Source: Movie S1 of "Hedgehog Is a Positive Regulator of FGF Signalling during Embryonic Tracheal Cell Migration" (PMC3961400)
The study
The authors use fly embryos with altered Hedgehog signalling, mainly patched (ptc) mutants, to study how migration of the tracheal (airway) branches is guided. They focus on the ganglionic branches, which form on the lateral/ventral side of the embryo and target the central nervous system (ventral nerve cord).

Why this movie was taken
It is the wild-type reference for a matching movie of a ptc mutant. A live embryo carries btlGAL4 and UAS-CD8-GFP, so green shows GFP in tracheal cells and reveals their shape and cytoplasmic extensions. Single panel, one colour. Confocal z-stacks (0.5 µm steps) were taken every 3 min; the paper says its images are maximum projections. The printed clock runs from 00:00 to 04:57, which fits hours:minutes (100 frames). No scale bar is visible; orientation and exact stage are not stated for the movie. No label identifies individual branches or the other green patches.

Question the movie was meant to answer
How do the cells of the ganglionic branches, especially those at the tips, change in shape and position over time in a normal embryo?

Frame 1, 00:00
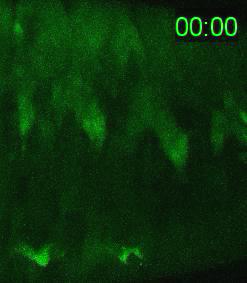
The Drosophila airway starts as separate, segmentally repeated clusters of epithelial cells that bud and branch without dividing. In other work, their FGF receptor Breathless (Btl) detects the ligand Branchless, made by cells outside the trachea. Cells at the branch tips respond most strongly, extending filopodia and crawling forward while stalk cells follow and rearrange into a tube. Ganglionic branches use this machinery to grow ventrally into the nerve cord. Patched restrains Hedgehog signalling, so this wild-type embryo sets the normal guidance and timing against which the ptc mutant can be judged.

Here the btl-driven membrane GFP shows an early stage of outgrowth: neighbouring segments have each formed a short, broad bud, tapering in the same, presumably ventral, direction. The buds are still multicellular masses rather than slender tubes, and most of the territory ahead of them is empty. One bud already sends a thin thread from its tip, probably a filopodium exploring the substrate. The faint signal behind the buds is probably the rest of the tracheal tissue, deeper or weakly expressing. Two bright, irregular patches lie well ahead of the buds and separate from them; they may be midline glia, which also express btl, but nothing here confirms that.

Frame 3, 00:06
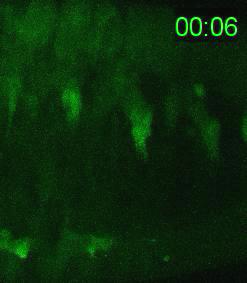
The whole tissue is moving, carrying branches and ventral patches together along the body axis and dorsally, so most displacement here is not branch migration. Neighbouring buds slide by roughly two-fifths of a segment in six minutes and end up about 14% closer together, while another bud has entered view. Germ-band retraction shortens segments at about this stage in other work, but over a far longer time, so the embryo is more probably rolling or settling, with the spacing foreshortened; a shift in focus could contribute.

Against that drift, the tip cells show early polarised protrusion. The brightest central bud had a blunt wedge-shaped end; by 00:03 it drew out a narrower extension, which persists at 00:06. This is probably actin-driven protrusion by the lead cells, with the wider cell mass still behind. The leftmost branch keeps its thin leading thread, suggesting it is more than a momentary flicker. The gap between the buds and the ventral patches has not shrunk, so tips are reshaping before measurable ventral advance.

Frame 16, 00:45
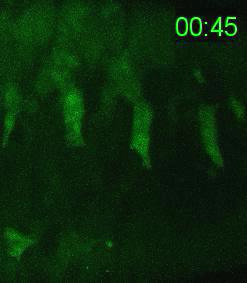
The ganglionic branches now advance ventrally by themselves: their tips get closer to the ventral patches, which stay at about the same level, while the stalks lengthen behind. The drift along the body axis reverses slowly after 00:12, and the segments stop crowding and begin to spread apart again, as a rolling or settling embryo would allow.

Protrusion precedes cell-body advance in the central branch. Its lead cells hold out a thin thread at 00:12–00:18, which thins or partly withdraws by 00:24 as the cell body stays put. By 00:33 they extend a new process plus a side corner, and by 00:45 the body has moved forward behind it. The branch next to it instead spreads a broad foot and gains more length, and the rightmost branch also keeps a faint, changing process or foot ahead of its body. Probably, tip cells repeatedly probe, adhere and pull, while stalk cells elongate or rearrange. The fainter stalk bases now visibly join the dorsal tracheal tissue, consistent with extension without detachment, although focus may contribute.

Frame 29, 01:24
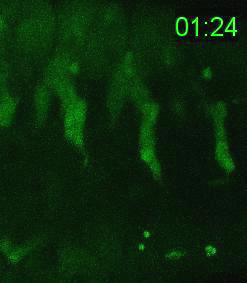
The ganglionic branches keep lengthening, each at its own pace, but the gap to the ventral patches hardly closes because the tissue also shifts ventrally: first the dorsal forks, then, after about 01:03, mainly the patches themselves. The branch that ended in a broad foot narrows by 00:57 and holds out a thin process that persists, with changing form, to 01:24. This process clearly outruns the shared shift, yet its cell body barely advances: the cell has polarised without yet pulling forward. In the central branch the narrow leading extension thickens, while a brighter bulge, probably a cell body, lags behind it; its tip only keeps pace with the patches.

The rightmost branch gains less ground and narrows mid-stalk, as stretching or rearranging stalk cells would. Its lead cell holds a faint foot just ahead of the body, which spreads into a crossbar by 01:12–01:24, so it is probably probing sideways before advancing.

Dorsally, a second limb becomes clearer beside two ganglionic stalks, forming an inverted V. This is probably the anterior lateral-trunk branch diverging from the posterior, ganglionic one. The scattered bright ventral bodies lie well ahead of the tips; they may be hemocytes or debris.

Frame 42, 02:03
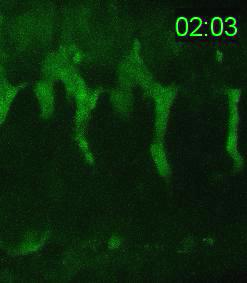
The ganglionic branches now lengthen mainly by thinning, with cells spreading along the branch. The tips hold nearly level while the stalk bases and tracheal fork shift dorsally, so the branches may be stretching between anchored tips and displaced bases. Tissue drift could also be masking some tip advance.

In the branch that had polarised without pulling forward, the broad body narrows and the thin process fills into a knobbly column by 01:51, probably as cell bodies move in. The central branch develops a narrow neck behind a distinct distal bulge, probably the lead cell, which still holds a faint process ahead. Stalk-cell intercalation or stretching could make this neck.

A second direction of outgrowth appears: the stalk shoulders sharpen into side spurs, and around 01:57 faint threads span toward the next segment's anterior limb. This supports reading those limbs as lateral-trunk branches, with their cells probably seeking partners; fusion is not shown.

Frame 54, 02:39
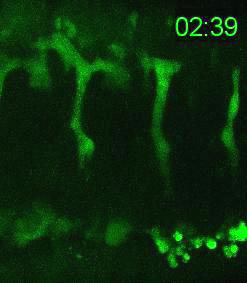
The lateral airway is now linking neighbouring segments. The side spur from one ganglionic stalk reaches the next segment's anterior limb by about 02:15, and the bridge thickens until 02:39. This is probably the lateral trunk forming; contact is clear, but a shared lumen cannot be seen. The central stalk loses its visible link to its own dorsal fork, perhaps as that tissue leaves focus.

Ventrally, the tips hold level or edge forward while both stalk bases and ventral patches shift dorsally. The tips therefore do gain on the patches, so drift was masking real advance alongside stretching. The leftmost full stalk thins behind a rounded distal bulge, probably a lead-cell body, with a process ahead of it; the central lead process reaches further.

The patches now appear at roughly segmental spacing, strengthening the midline-glia reading. Bright granular bodies gather beside them from 02:15; they are probably hemocytes, perhaps carrying engulfed GFP-positive debris, though autofluorescent material remains possible.

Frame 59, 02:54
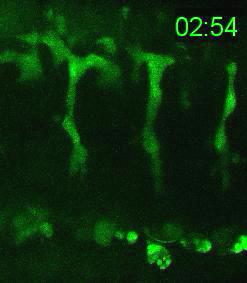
The three ganglionic branches are at different points in the same protrude-then-follow cycle. In the rightmost, the lead cell extends a faint process well ventrally, mostly by 02:45, while the cell bodies barely advance and the neck between them thins to a bead-like chain. In the central branch, the existing process fills in without its end advancing much, so cytoplasm or a cell body is probably moving into it. In the leftmost, the distal bulge itself moves ventrally and elongates, ending in two short prongs, as its stalk thins behind. This fits lead-cell traction with stalk-cell stretching or intercalation.

Ventrally, another faint patch becomes clear at about segmental spacing, further supporting midline glia. The granular bodies regroup within minutes while these patches stay put. One cluster now looks like a cell packed with round compartments, strengthening the reading of hemocytes carrying engulfed material. No branch tip has reached the patches.

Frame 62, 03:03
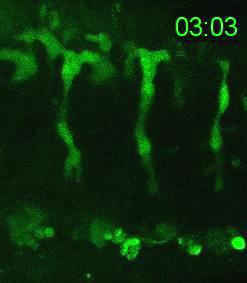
The branches are lengthening unevenly: lead cells hold or extend their protrusions while the stalk cells behind them are drawn thin. In the leftmost branch the distal bulge and the cell body behind it move a little further ventrally, while the fork stays nearly level. The stalk between them narrows to a faint strand by 03:03, and cell material gathers at the fork. Probably the stalk cells are being stretched or sliding past one another under tip pull. The lead cell's two short prongs lengthen and separate, suggesting it is testing two adhesion sites.

In the rightmost branch the lead process stops advancing but its end swells into a small knob by 03:00, with only a thin link back to the cell body. The central process develops a milder swelling. These may be growth-cone-like ends gathering membrane; focus could exaggerate the gaps.

A fourth ventral patch, again at segmental spacing, fits midline glia. The granular cells shift past these patches within minutes, as motile hemocytes would.

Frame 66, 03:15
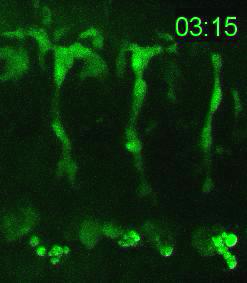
The lead cells reshape their front ends more than they advance, while the branches keep being drawn out. The forks shift slightly dorsally and the tips slightly ventrally, so each branch lengthens a little and the gap to the ventral patches narrows only modestly.

In the leftmost branch, the lead cell's two prongs become unequal from about 03:09: one persists as a pointed process while the other blunts into a broad shoulder. Probably one adhesion site is winning. The distal bulge also pulls away from the cell body behind it, leaving a narrow waist. The central branch's knob sends a faint, oblique thread further ventrally by 03:15, a probable filopodium. Behind it the cell body becomes compact and bright, held back as the lead process thins. The rightmost knob persists but gains little ground.

The leftmost stalk looked fuller at 03:06–03:09 before thinning again, so its faintness at 03:03 was probably partly focus. Granular cells regroup beside the steadier patches, one briefly ring-shaped, consistent with macrophage-like hemocytes.

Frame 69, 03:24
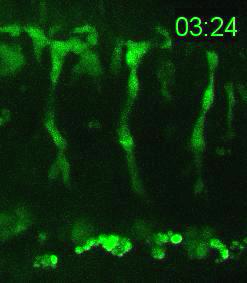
The central branch's lead cell is consolidating its protrusion. The narrow link between its cell body and distal knob fills to an even, tapering process by 03:24, with little change in reach beyond tissue drift. Membrane and cytoplasm probably flow into an established extension rather than pushing a new one. The fine filopodium ahead of it lasts through 03:21, then fades or shortens, as exploratory filopodia typically do.

The leftmost lead cell restores its blunted prong by 03:18 and keeps both as a clear V, so the earlier suggestion that one adhesion site was winning looks premature. The rightmost branch barely changes, its small knob still thinly linked. Overall advance has paused while the fronts remodel.

Ventrally, a dim body beside a steadier patch brightens and merges into a bright granular chain by 03:21. It was probably a hemocyte rising into focus, so dimness alone does not identify midline glia.

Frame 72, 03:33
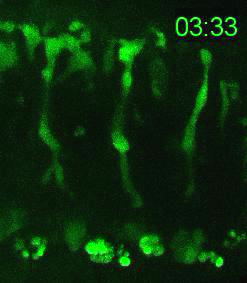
The central lead cell ends its pause: its process pushes ventrally, most clearly by 03:27, then more slowly to 03:33, while its bright cell body keeps its level. The process advances obliquely, the way the earlier filopodium pointed, and ends in a small bent foot. The filopodium may have selected this path before the thicker process filled it, so the remodelling at 03:24 looks like preparation for advance. The gap to the ventral patches narrows, but there is no contact.

The other branches lag. The leftmost lead cell keeps its V, with a faint thread now ahead of one prong, while a stalk cell near its fork rounds into a bead, with thin links on either side. In the rightmost branch the two cell bodies merge into a smoother column, probably stalk cells sliding alongside each other, and the knob dims without gaining ground.

Dorsally, the dim anterior limb between the leftmost and central stalks sends a thin arm back toward the leftmost stalk, below the first lateral bridge, probably adding to the lateral network. Granular cells split and regroup within minutes beside steadier patches, as hemocytes would.

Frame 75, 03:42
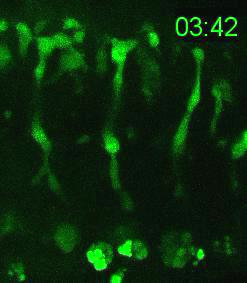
The lead cells spend this interval rearranging material inside existing protrusions, with little net advance: tips, cell bodies and ventral patches all shift together along the body axis and slightly ventrally. The central process fills behind its bent foot by 03:39, leaving a narrow kinked link to the foot. Cytoplasm is probably entering the shaft while the foot stays anchored, though part of the link may lie out of focus. In the leftmost lead cell the V's junction moves ventrally faster than its ends, so the shared shaft lengthens and the prongs shorten. One prong dims, but both persist.

The central and leftmost stalks look fainter behind their lead cells, consistent with thinning. In the rightmost branch a neck again separates the two cell bodies, so the smoother column at 03:33 was not lasting intercalation. Drift brings in part of what is probably the next ganglionic branch.

Small groups of granular cells move ventrally by about their own width in three minutes while larger clusters shift much less, supporting motile hemocytes. The broad patch near the rightmost branch also looks granular, so its glial identity remains uncertain.

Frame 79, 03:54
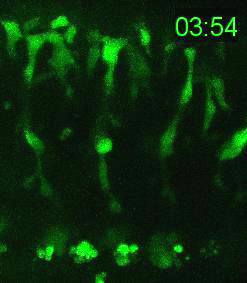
The ganglionic branches keep thinning between their cell bodies while the lead cells largely hold their ventral reach. After allowing for the continuing drift along the body axis, the tips gain very little. In the rightmost branch the neck between the two cell bodies stretches from 03:45 into a faint strand as the distal body slips slightly ventrally. This fits lead-cell pull on a stretching or intercalating stalk. Its thin link to the knob shows best at 03:48–03:51, then fades, so the process is probably continuous but near the detection limit.

The central lead cell rounds into a compact ball by 03:51, with little visible signal behind it, while its process and foot persist. Its bulk is probably waiting behind an anchored front. The leftmost cell keeps both prongs, one dimmer; the stronger one sends a faint thread toward the ventral patch at 03:45–03:51, so it may be probing a path, though neither prong has clearly won.

The dim anterior limb beside the leftmost stalk now has two arms, one back to that stalk and one pointing ventrally. The neighbouring branch shows a bulky body with a faint leading patch, suggesting the same protrude-first organisation. Granular cells beside the steady patches rearrange within minutes, as in hemocytes carrying engulfed material.

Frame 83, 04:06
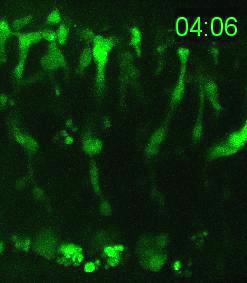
The ganglionic lead cells mostly redistribute material and probe ahead; after allowing for drift, their tips gain little. In the leftmost branch, the stronger prong still carries a very faint thread aimed at a ventral patch, and by 04:03 the prong, the shared shaft and the cell body form one clear line. The thread is probably a filopodium sampling the path, though both prongs persist. In the rightmost branch a second, fainter lobe appears just ahead of the knob, so its front is probably beginning to extend while the knob itself holds. The central cell's bent foot rounds into a fuller knob by 04:03, suggesting material is still entering the anchored front. Its cell body loosens from a compact ball and dims, perhaps partly from focus, without clearly following.

A slender limb between the rightmost branch and its neighbour behaves differently: its bulge slides ventrally, mainly before 04:00, leaving a thin stalk. A cell body has probably moved along the branch and stretched what lies behind.

Granular cells also gather between the leftmost and central branches, as roaming hemocytes would. One bright body passes the broad patch near the rightmost branch, which stays diffuse, so passing hemocytes may explain some of its granularity.

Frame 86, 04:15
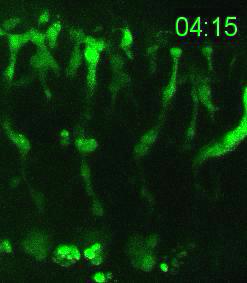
The leftmost lead cell resumes ventral advance along a path its filopodium had already probed. By 04:09 the prong that carried the faint thread stretches ventrally and its end broadens, while the other prong shortens to a dim spot, still thinly joined to the shared shaft. The stronger prong gains on the ventral patch even after allowing for drift, so one adhesion site now seems to be favoured, probably with membrane and cytoplasm flowing into the thread.

The rightmost branch also advances, though only as a faint lobe: its knob holds its level while the lobe ahead stretches ventrally by 04:15 and the patch beyond stays put. The central cell body brightens by 04:09 and flattens sideways behind a stationary foot, so its earlier dimming was probably focus; faint signal behind it supports a thin, unbroken stalk. The neighbouring branch tapers and bends ventrally at its front, with two very faint processes below the body, probably polarising toward its own target.

One granular body moves along the axis against the drift, which supports active hemocyte migration.

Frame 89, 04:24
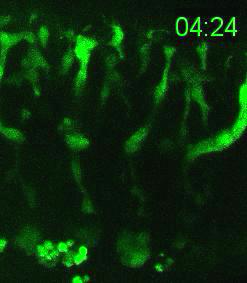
The neighbouring ganglionic branch now probes ventrally, supporting the view that it polarises before it advances. From the bent front of its thick body, a thread clear at 04:18–04:21 runs ventrally and curves back at its end, meeting a fainter process from the body to form a loop that brightens at its lowest point by 04:24. These are probably fine lead-cell processes, while most of the cell mass remains behind; a separate faint spot lies further ventrally.

In the rightmost branch the faint lobe ahead of the knob reaches its furthest by 04:18–04:21, roughly halving the gap to its patch since about 03:50, while knob and cell body stay behind. The leftmost and central branches mainly hold position as the tissue drifts along the axis. The central shaft stays continuous with its foot, and the leftmost process dims without gaining on its patch.

Dorsally, a dim limb between the central and rightmost stalks has split into two thin arms, each pointing toward one of the flattened bodies below, probably cells seeking lateral partners. Granular cells converge into a chain ventrally, while a bright body beside the central lead cell moves dorsally and dims, as a passing hemocyte would.

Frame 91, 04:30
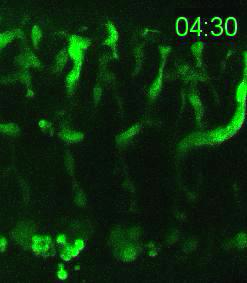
The lead cells of the three older branches hold their ground. In each, cell body, tip and ventral patch shift dorsally together, closing slightly on the dorsal stalks, which stay nearly level. Because the patches shift too, this is more likely embryo rolling or uneven tissue movement than retraction. The rightmost cell body narrows, and the central shaft dims while keeping its reach, so neither lead cell has yet pulled its bulk forward.

The neighbouring branch is the exception: the returning arm of its loop fades by 04:30, leaving a single thread that curves from the bent front to a bright end. That end shifts dorsally less than the cell mass, suggesting the process is lengthening while the bulk waits.

The central stalk's lower end brightens into a bulge, probably a stalk cell body, though focus may contribute. Beside it, the two arms of the dim limb lengthen toward the flattened bodies without yet clearly joining both.

A granular body beside the central lead cell moves off along the axis, faster than the drift, and brightens. This is behaviour expected of a migrating hemocyte, not a shed piece of trachea.

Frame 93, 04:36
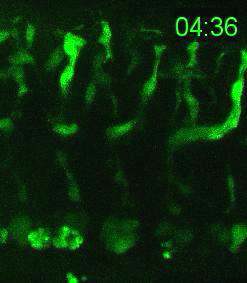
The clearest ventral outgrowth now appears one segment beyond the neighbouring branch. A slender, spindle-shaped process, barely detectable at 04:30, brightens and lengthens toward the ventral patch by 04:36 without sharing the dorsal shift around it. It is probably the front of the next ganglionic branch, polarised like its neighbours, though its parent cell is not visible and improving focus may exaggerate its growth.

The established lead cells mostly hold position: their bodies, tips and ventral patches still drift dorsally together. In the neighbouring branch, thread and distal spots keep pace with the body, so the lengthening suggested at 04:30 does not clearly continue. The thread now runs straighter, and two faint spots lie ahead, leaving its true tip uncertain.

The granular body beside the central lead cell turns dorsally by 04:33, then leaves view. Ventrally, scattered granules gather into a ring around a dark centre, as expected if a hemocyte's engulfed compartments surround its unlabelled nucleus; others move against the drift.

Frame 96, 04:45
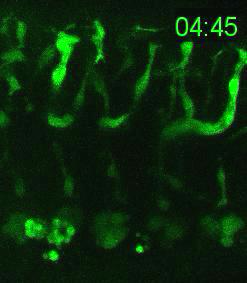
The lateral airway network is closing up between segments, while the ganglionic tips mostly travel with the tissue. The two arms of a faint inverted V, which had been growing, become continuous by 04:42–04:45: one meets the flattened body above the rightmost tip, and the other narrows and shifts toward the central one. A similar limb meets the neighbouring branch's thick body. These are probably lateral-trunk arms from adjacent segments joining, as paired fusion cells do in that trunk in other work (PMC5117212), although focus helps reveal them and a shared lumen cannot be seen. The flattened bodies may therefore be lateral-trunk junction cells, not lead-cell bulk waiting to follow as I suggested, which would explain why they do not follow the tips.

One segment beyond the neighbouring branch, the spindle's end fills into a small, splayed foot without clear gain on its patch, probably consolidating like the central front earlier. A very fine oblique thread now runs from the neighbouring branch's front toward this foot, perhaps a long filopodium; contact is not resolved.

Two small granular bodies outrun the drift, one moving dorsally toward the ring-shaped cell and the other along the axis, as motile hemocytes would.

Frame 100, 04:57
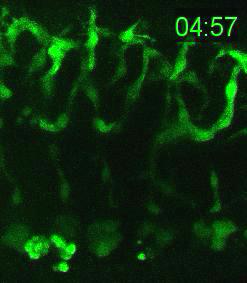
The ganglionic lead cells end the movie holding their front line: tips, lateral bodies and ventral patches shift ventrally and along the axis together, so none clearly gains on its target. Even so, over five hours broad buds have become drawn-out branches with thin leading processes near the patches, though contact is not resolved.

The clearest change is dorsal. Behind a pre-existing thin thread, a cell body brightens from 04:48 and by 04:57 bears several spiky processes, while arched links between neighbouring limbs become continuous. These cells are probably exploring and joining the airway network, but the ventral shift and focus also bring dorsal tissue into view.

The ring-shaped granular cell opens into an oblique chain by 04:54, so its dark centre may have been a gap between compartments or cells rather than a nucleus. A small granular body below it moves against the drift, supporting active hemocyte migration.

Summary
Tracheal branches grow without cell division: in other work, FGF-responsive tip cells protrude and pull while stalk cells follow by stretching or intercalating. Here, short multicellular buds tapered ventrally at 00:00. After an early slide along the body axis, probably embryo rolling, they advanced ventrally by 00:45, with thin protrusions preceding cell-body movement. From 00:45 to 01:24 the branches lengthened, but the ventral patches shifted too, so little gap was closed. From about 01:24 to 03:15 their stalks narrowed between bulging cell bodies, consistent with tip pull and stalk-cell rearrangement. From 03:15 to 04:21 advance was intermittent: fronts filled, forked and swelled, then extended again, the central one by 03:33, the leftmost by 04:09 and the rightmost, faintly, by 04:18. Afterwards tips moved mostly with the tissue, ending near the ventral patches without resolved contact. Meanwhile a lateral bridge reached the next segment's limb by 02:15 and thickened by 02:39; further arms grew from 03:27 and more links became continuous by 04:45, although focus helped reveal them. These are probably lateral-trunk connections. Throughout, drift and focus limited measurement of true advance.

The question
The movie answers this partly. It clearly shows the wild-type sequence: broad buds (00:00) become long branches with narrow necks and leading processes (02:39, 03:33), then sparse, thin fronts near the ventral patches (04:57). Tips are directed ventrally from the start, but advance in steps and at different rates between segments. They bend, swell and fork along the way, as in the leftmost V and central bent foot at 03:33. Membrane GFP does not separate individual cells or nuclei, so lead cell, process and stalk cell are often inferred. Nerve-cord entry, guidance signals and the role of Hedgehog are not shown; those need the mutant comparison and labelled targets.

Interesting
1. Leading swellings separate from the larger bodies behind them (03:33–04:57). They could be tip-cell bodies that have moved ahead, or anchored processes of cells left behind; the larger bodies may join the lateral trunk. The separation is clear, its meaning uncertain. Nuclear and junction markers with single-cell labelling would decide.

2. The leftmost front forks from 02:54, and the prong bearing a filopodium dominates by 04:09, although its rival stays thinly attached to at least 04:21. This could reflect competition between adhesion sites. I am moderately confident of the fork but not of the cause. Faster imaging of actin and adhesion reporters, plus laser cutting of one prong, would test it.

3. Granular bodies rearrange within minutes and some move against the drift, while the segmental patches stay steady. They are probably hemocytes carrying debris, since macrophages normally disperse along the nerve cord clearing dying cells (PMC7428013), and the patches are probably midline glia, some of which need Btl to migrate (PMC3634451). In the matching ptc movie the same driver marks a continuous ventral band, with similar granular bodies later, which fits a midline source. I am fairly confident of motility, less of identities. A hemocyte reporter, glial markers and a no-GFP autofluorescence control would test this.

